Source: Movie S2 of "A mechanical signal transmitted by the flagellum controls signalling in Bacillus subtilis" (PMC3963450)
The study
The authors ask whether the state of flagellar rotation is linked to the activity of the DegS–DegU two-component system, using mutants, an inducible flagellar clutch protein and an antibody against the flagellar filament.

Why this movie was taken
It checks cell motility in the antibody experiment. Otherwise wild-type cells carrying a PdegU-lacZ reporter (read by enzyme assay, not visible here) were grown in LB to OD600 0.4. Serum containing antibody to the filament protein Hag was added at 1:20, and a sample was put in a thin channel between slide and coverslip and filmed about 5 min later. Single panel, phase contrast, 40x objective; no fluorescent marker, and flagella are not labelled. Playback is 5 frames per second; the real frame interval is not stated. The red scale bar is 100 pixels.

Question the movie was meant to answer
How do the cells move, and how are they arranged, shortly after the antibody is added?

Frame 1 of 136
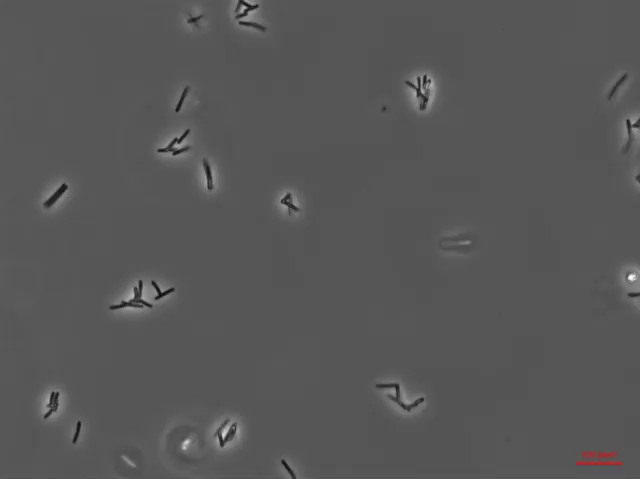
Bacillus subtilis swims with many flagella spread over its rod-shaped body. Each has a membrane-anchored rotary motor, driven by protons flowing through the MotA–MotB stators, a flexible hook and a long helical filament of the protein Hag. Normally the rotating filaments gather into a bundle that pushes the cell forward. The antiserum attacks this outermost part: bivalent antibodies can tie together filaments of one cell, jamming its bundle, or of neighbouring cells, tethering them. Either would load or stall motors whose parts are intact, so the experiment can ask whether DegS–DegU senses impeded rotation rather than a missing flagellum.

About five minutes after serum addition, many cells are already grouped into small, loose clusters of roughly three to seven rods, among single cells and pairs. Rods meet end to side, in T and V shapes, and splay at odd angles. Incomplete separation after division could explain end-to-end pairs and some bent chains, but not side attachments. In the study's companion movie of the same strain without antibody at this time point, cells lie scattered as singles and short pairs, so these clusters probably reflect cross-linking by antibody, although the filaments are too thin to see. Some cells lie out of focus, at other depths in the channel. One frame cannot show whether cells swim, drift or merely jiggle.

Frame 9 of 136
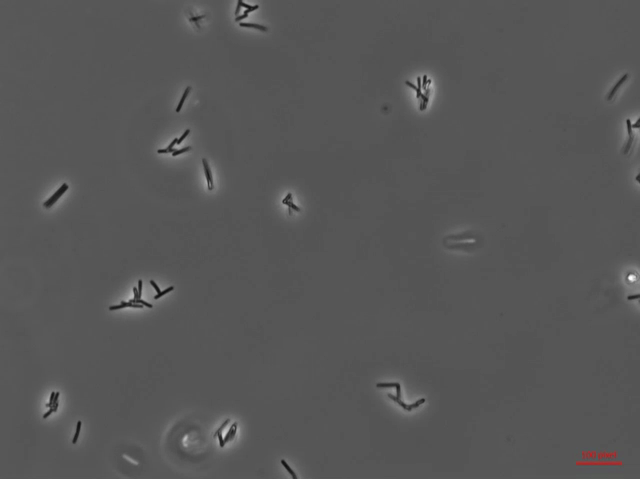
The cells are not swimming: over these eight frame steps the focused rods barely move and the suspended ones shift at most about a fifth of a body length, with single cells and clusters holding their places. In the study's companion movie of the same strain without antibody, shown at the same scale and playback rate, cells advance about a third of a body length per frame, so swimmers would have covered some two to three body lengths by now. The real frame interval is not given for either movie, but such runs would stand out at any similar sampling.

Over this short time most clusters also keep their internal angles, with no rod pulling free, so the links between cells look fairly stiff. Sticking to the glass could hold some cells still. However, a blurred rod at another depth only shifts and tilts slightly, as expected from drift or Brownian motion, so lost propulsion is probably not just adhesion. Antibody-tangled filaments would explain this, including in lone cells, but immobility cannot show whether the motors have stalled or still turn without useful thrust.

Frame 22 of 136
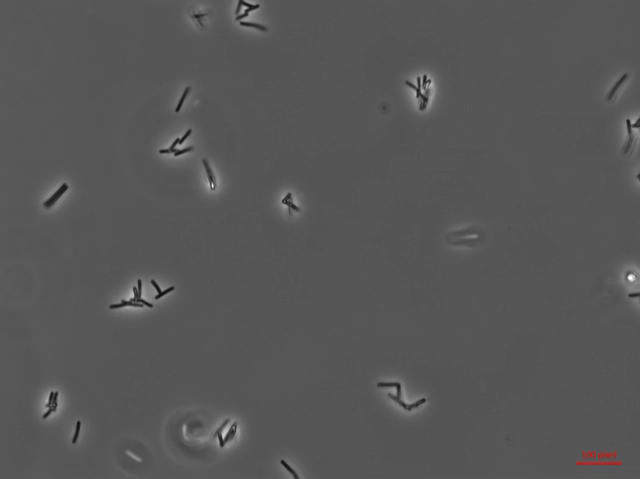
The cells still show no propulsion, and what little they move looks passive. The out-of-focus rods in mid-field and near the lower edge both creep a small fraction of a body length in roughly the same direction. Independent swimmers would each follow their own heading, so slow fluid flow carrying unattached cells fits better. Many sharply focused cells barely shift, probably because they rest on or stick to the glass.

The four-rod cluster slides slightly along the field while the single cell beside it stays put. Its rods nearly keep their relative angles, so the group moves as one body, held by cell-to-cell links, plausibly antibody-bridged filaments. In the pair just below, the shared lower end turns bright and hollow while the upper end stays dark, so at least one rod is probably tipping out of the focal plane about that end. No cell joins or leaves a cluster. In Salmonella exposed to agglutinating IgA, motility drives the collisions that build clumps and non-motile mutants fail to clump (PMC10232770), so clumping here probably happened largely before swimming was lost. Motor rotation itself remains unseen.

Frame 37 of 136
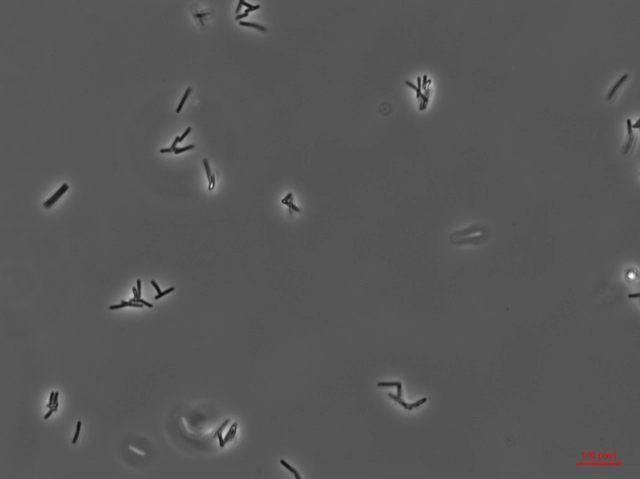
The cells still make no headway; what moves is passive. The pair just below the four-rod cluster opens into a narrow V: its partner, looking short because it is steeply tipped, leans away from its neighbour while the two stay joined at their bright lower end. That link therefore has some give, so the "fairly stiff" joints of my earlier note do not hold for every pair. A flexible tether of cross-linked filaments could allow this, as could an incompletely separated division site, and thermal motion is probably enough to drive it.

The out-of-focus rod near the lower edge drifts and tilts, covering over a third of its length, and the mid-field rod drifts less and turns slightly. The defocused mass beside the lower cluster travels the same way and shows an angled outline, so it is probably a suspended clump of cells. None makes the run a working bundle would give. The single cell above the four-rod group creeps only slightly. Other clusters keep their form, and no new joining is seen. Slowly turning or jammed motors would look alike here.

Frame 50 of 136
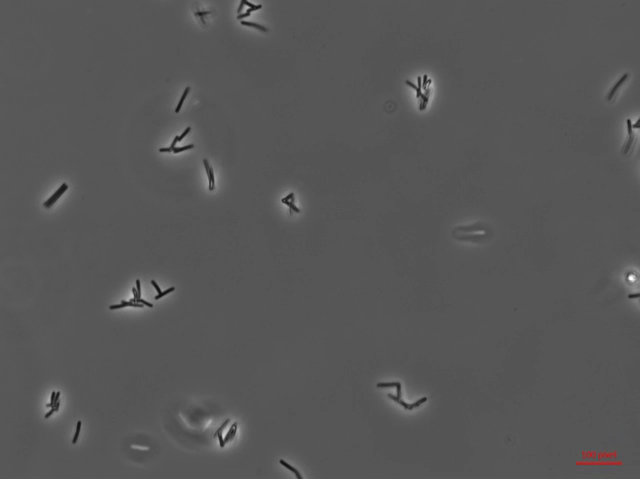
The cells remain without propulsion, and suspended ones keep turning and drifting passively. The out-of-focus rods in mid-field and near the lower edge creep a small fraction of a body length the same way, and so does a small out-of-focus particle near the splayed upper cluster. If that particle is debris, slow flow explains the shared drift without any flagellar thrust. Both rods also turn gradually, in opposite senses, by about 10 to 20 degrees, and each ends at a wide angle to the drift rather than along it. A cell pushed by its own bundle would be expected to move along its long axis, so these rods are being carried sideways as well as along. Brownian rotation is the simplest cause of the turning, though weak, unbundled flagellar activity cannot be ruled out.

The pair below the four-rod cluster stays joined while its partner's visible length increases, probably as it tilts toward the focal plane. The link therefore seems to flex in depth too, and part of the V I described earlier may have been such tilting. The larger in-focus clusters neither gain nor lose cells, so their links survive this jostling.

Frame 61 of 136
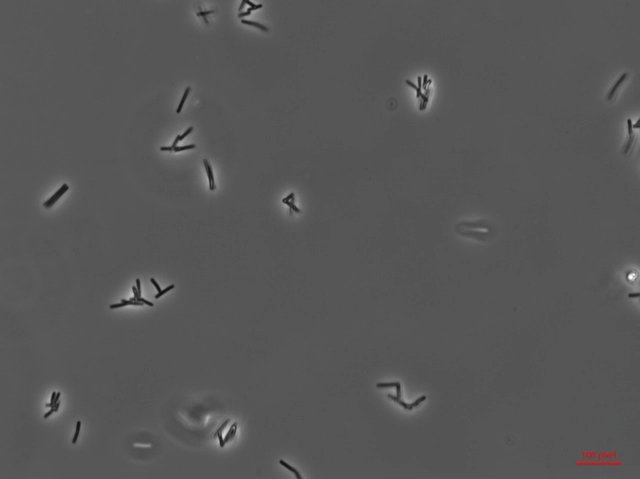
The joined pair below the four-rod cluster closes its narrow V: the two rods stay distinguishable through most of the interval, then near its end they lie almost flush, or one above the other, as a single slightly curved outline. The opening I described earlier was therefore reversible, not the start of detachment. A short, flexible tether, perhaps cross-linked Hag filaments, would let thermal motion swing the partner both ways, and an incompletely separated division site could hinge similarly. A tilt in depth may account for part of the closure, and motor torque passed through tangled filaments cannot be excluded.

Propulsion is still absent. The out-of-focus mid-field rod, the lower one and the small particle near the splayed cluster all shift in roughly the same direction, the rods by up to about a fifth of a body length, which strengthens the case for slow flow. In the four-rod cluster the two right-hand rods begin to swing together, by about five degrees, so that group also has some slack. No cell joins or leaves a cluster.

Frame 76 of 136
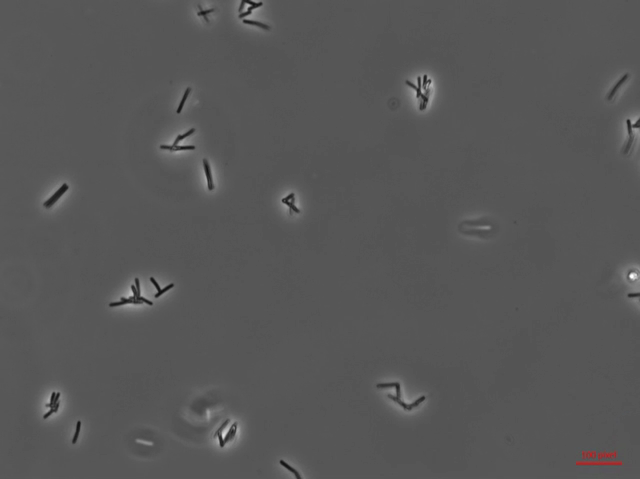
The cells still generate no thrust, and the clusters hold their members while some joints flex. In the four-rod cluster, the two right-hand rods keep turning together by about eight to ten degrees, keeping the angle between them, so the lower one now lies almost in line with its left neighbour. That group is therefore not as rigid as I described when it slid as one body: it bends mainly where the right-hand rods meet the left one, and part of the change is the group tilting as a whole. Its joints probably combine cohesion with slack, as cross-linked filaments would allow. The joined pair below stays closed and looks straighter, so its partner has not swung out again.

The out-of-focus rods and the small particle again drift only slightly and in the same general direction, consistent with slow flow. The lower rod reverses its earlier turning, and both rods still lie at a wide angle to the drift, so neither is being steadily aligned by shear; Brownian rotation is simpler, though weak flagellar torque remains possible. The defocused mass beside the lower cluster also changes outline, perhaps a suspended clump slowly reorienting.

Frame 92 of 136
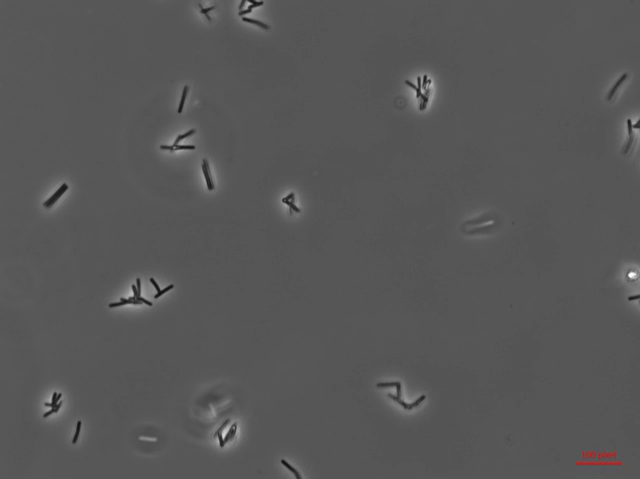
The lone cell above the four-rod cluster swings by about ten degrees, its upper end moving more than its lower, while it hardly travels. In tethered-cell assays a filament fixed to glass lets a working motor spin the whole body; this small, slow tilt looks more like Brownian motion of a loosely held or free cell. The joined pair below the four-rod cluster loosens again: its two rods, almost one outline before, become separately visible but stay attached, as a flexible tether such as cross-linked Hag filaments would allow, though tilting in depth or an unseparated division site could look similar. Slack also shows in the small lower-left cluster, where rods shift against each other without letting go.

The cells still produce no directed thrust. The two out-of-focus rods and the small particle again shift by only a fraction of a body length in broadly the same direction, as slow flow would carry them. The mid-field rod turns back toward the drift line, while the lower rod stays at a wide angle to it. Such unmatched turning favours Brownian rotation over ordered tumbling in shear, although weak flagellar torque could also fluctuate. The larger clusters neither gain nor lose cells.

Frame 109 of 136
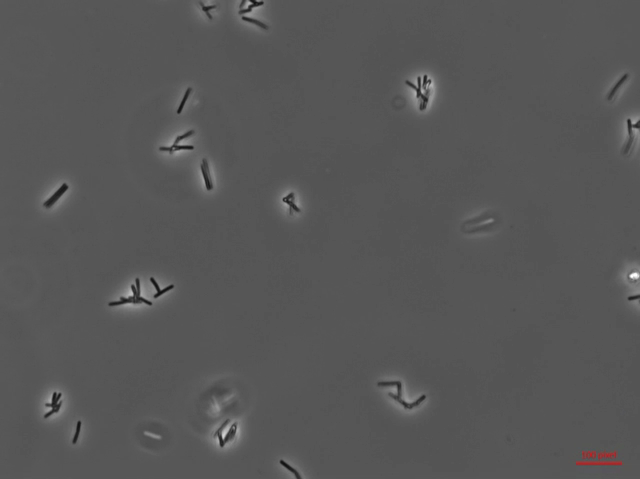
The cells still generate no thrust, and the lone cell above the four-rod cluster swings back. It tilts by roughly ten degrees while its lower pole hardly moves, returning close to the orientation it had before its earlier swing. An anchored flagellum with a working motor would be expected to carry the body on round; a swing that reverses over the same small angle fits Brownian wobble on a loose attachment, perhaps through filaments stuck to the glass, though an unanchored cell could also turn this way, and the motors remain unseen.

The suspended objects no longer move quite together. The lower out-of-focus rod, the defocused clump and the star-shaped group at the upper edge keep their usual heading, but the mid-field rod almost halts and the small particle slips back slightly. Uniform flow therefore fits this interval poorly; Brownian motion on a weak or locally varying flow fits better. In the joined pair the rods part more clearly, with the partner now lying on the opposite side of its neighbour from the earlier V, so it can swing across without detaching. No cluster gains or loses cells.

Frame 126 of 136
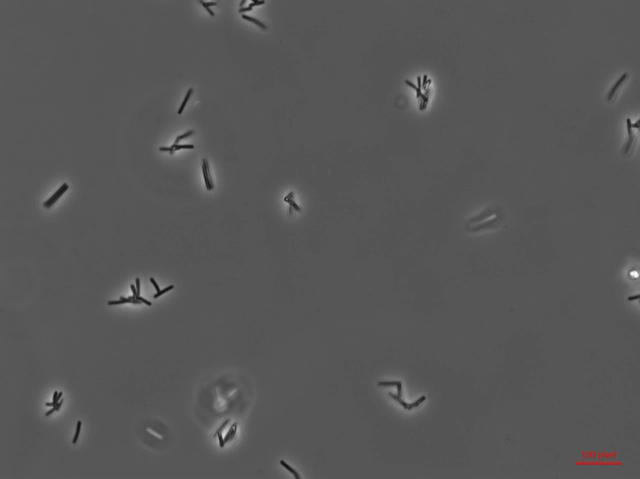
The cells remain unable to propel themselves, and only passive shifts are seen. The two out-of-focus rods, the defocused clump by the lower cluster and the small particle near the splayed cluster again move in broadly the same direction, none by more than a fraction of a body length. The disagreement in my last note was therefore temporary, and weak, fluctuating flow with Brownian motion on top fits better than either alone. Both rods also turn slightly, and the clump changes outline, probably as it reorients in depth.

The lone cell above the four-rod group stays within a few degrees of the orientation it swung back to. A freely turning motor on an anchored filament would be expected to carry it round, so a loose attachment moved by thermal motion is likelier, though a stalled motor would look the same. The joined pair draws closer again, and the small central cluster rearranges slightly, yet neither visibly loses a cell: the links flex but hold, as cross-linked Hag filaments could.

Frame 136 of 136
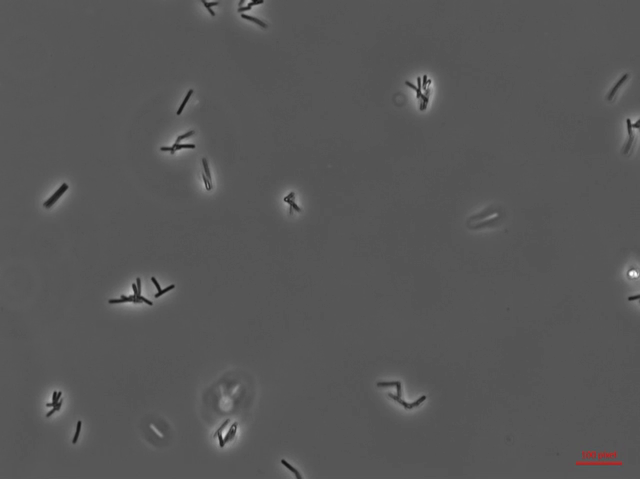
The cells end the movie as they began it, without propulsion and still clustered, while thermal motion probably keeps working the joints. In the joined pair below the four-rod cluster, one rod appears to shorten and its lower half brightens and hollows, so it is probably tipping steeply out of the focal plane while the two stay joined at that lower end. It did the same early in the movie, leaning to the other side, so the joint seems to let the rod swing about its end in depth as well as in the plane. The suspended clump also reorients, and the lower out-of-focus rod turns steeper with little net travel.

Both out-of-focus rods still creep in their usual direction, while the small particle near the splayed cluster moves partly against it, so flow alone does not explain everything; Brownian motion must contribute.

Across the whole movie, no cell swims and no cluster visibly gains or loses a member. Cells of this strain filmed without antibody swim freely as singles and pairs, so this fits Hag antibody having tangled filaments within and between cells. The movie shows lost swimming, not motor stalling or DegS–DegU activity, which need other measurements.

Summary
*B. subtilis* swims when rotary motors, driven by proton flow through MotA–MotB, turn bundled Hag filaments. Bivalent Hag antibody can tangle filaments within one cell or bridge neighbouring cells. Timing is by frame, since the real interval is not given (about 27 s of playback).

At frame 1, many cells already sit in small clusters, some meeting at odd angles. No cell swims through frame 136. The suspended rods travel only about one to two and a half body lengths over the whole movie, and the suspended clump a little farther. They share a steady net heading with the small particle despite brief disagreement around frame 109, and often lie across it, so weak flow plus Brownian motion explains most movement. Clusters keep their members, but some joints flex. In the pair below the four-rod cluster, one rod tips out of focus by frame 22, opens a V by 37, closes by 61, lies on the other side of its neighbour by 109 and tips out of focus again by 136. In the four-rod cluster, two rods turn together by about 20 degrees, mostly between frames 50 and 92. Cross-linked filaments probably supply these slack but durable links.

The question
Shortly after antibody addition, the cells do not swim; they drift, turn and jiggle passively. They are arranged as single cells, pairs and small clusters, joined end to end, side by side and in T, V or splayed forms. The movie answers this descriptive question clearly: frame 1 shows the arrangement, and comparing frames 1, 37, 61, 109 and 136 shows lost propulsion and lasting clusters.

It only partly answers why. The study's companion movies help: without antibody at the same time point, and with pre-immune serum at 30 minutes, cells swim about a third of a body length per displayed frame and are mostly single or in short pairs. Antibody cross-linking therefore fits well. Pre-immune serum was not filmed at 5 minutes in these files, filaments are invisible, and some cells may adhere to glass. Motor stalling and DegS–DegU activity are not shown.

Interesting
1. Joints differ in stiffness: one rod of the pair below the four-rod cluster swings from side to side and in depth about its end, while the bent chain at lower right keeps its near-right angle. Filament bridges may be slack and unseparated division sites or glass contact stiff. The difference is clear, its cause uncertain. Membrane and filament stains, plus antibody on cells lacking Hag, would test this.

2. The defocused clump and the small star-shaped group at the upper edge drift and reorient, so clusters are not held together by glass contact. They may form in suspension before loading, while cells still swim into each other (moderate confidence); in Salmonella with IgA, motility drives such collisions (PMC10232770). Imaging from the moment of serum addition, and comparing monovalent Fab fragments, would test cross-linking.

3. The lone cell above the four-rod cluster swings about ten degrees one way between frames 76 and 92 and back by 109, without sustained spinning. Its motors may be stalled, or its flagella may not be anchored (low confidence). Fast tracking of angular fluctuations, with and without a proton uncoupler, and a bead assay on filament stubs would separate motor torque from thermal motion.

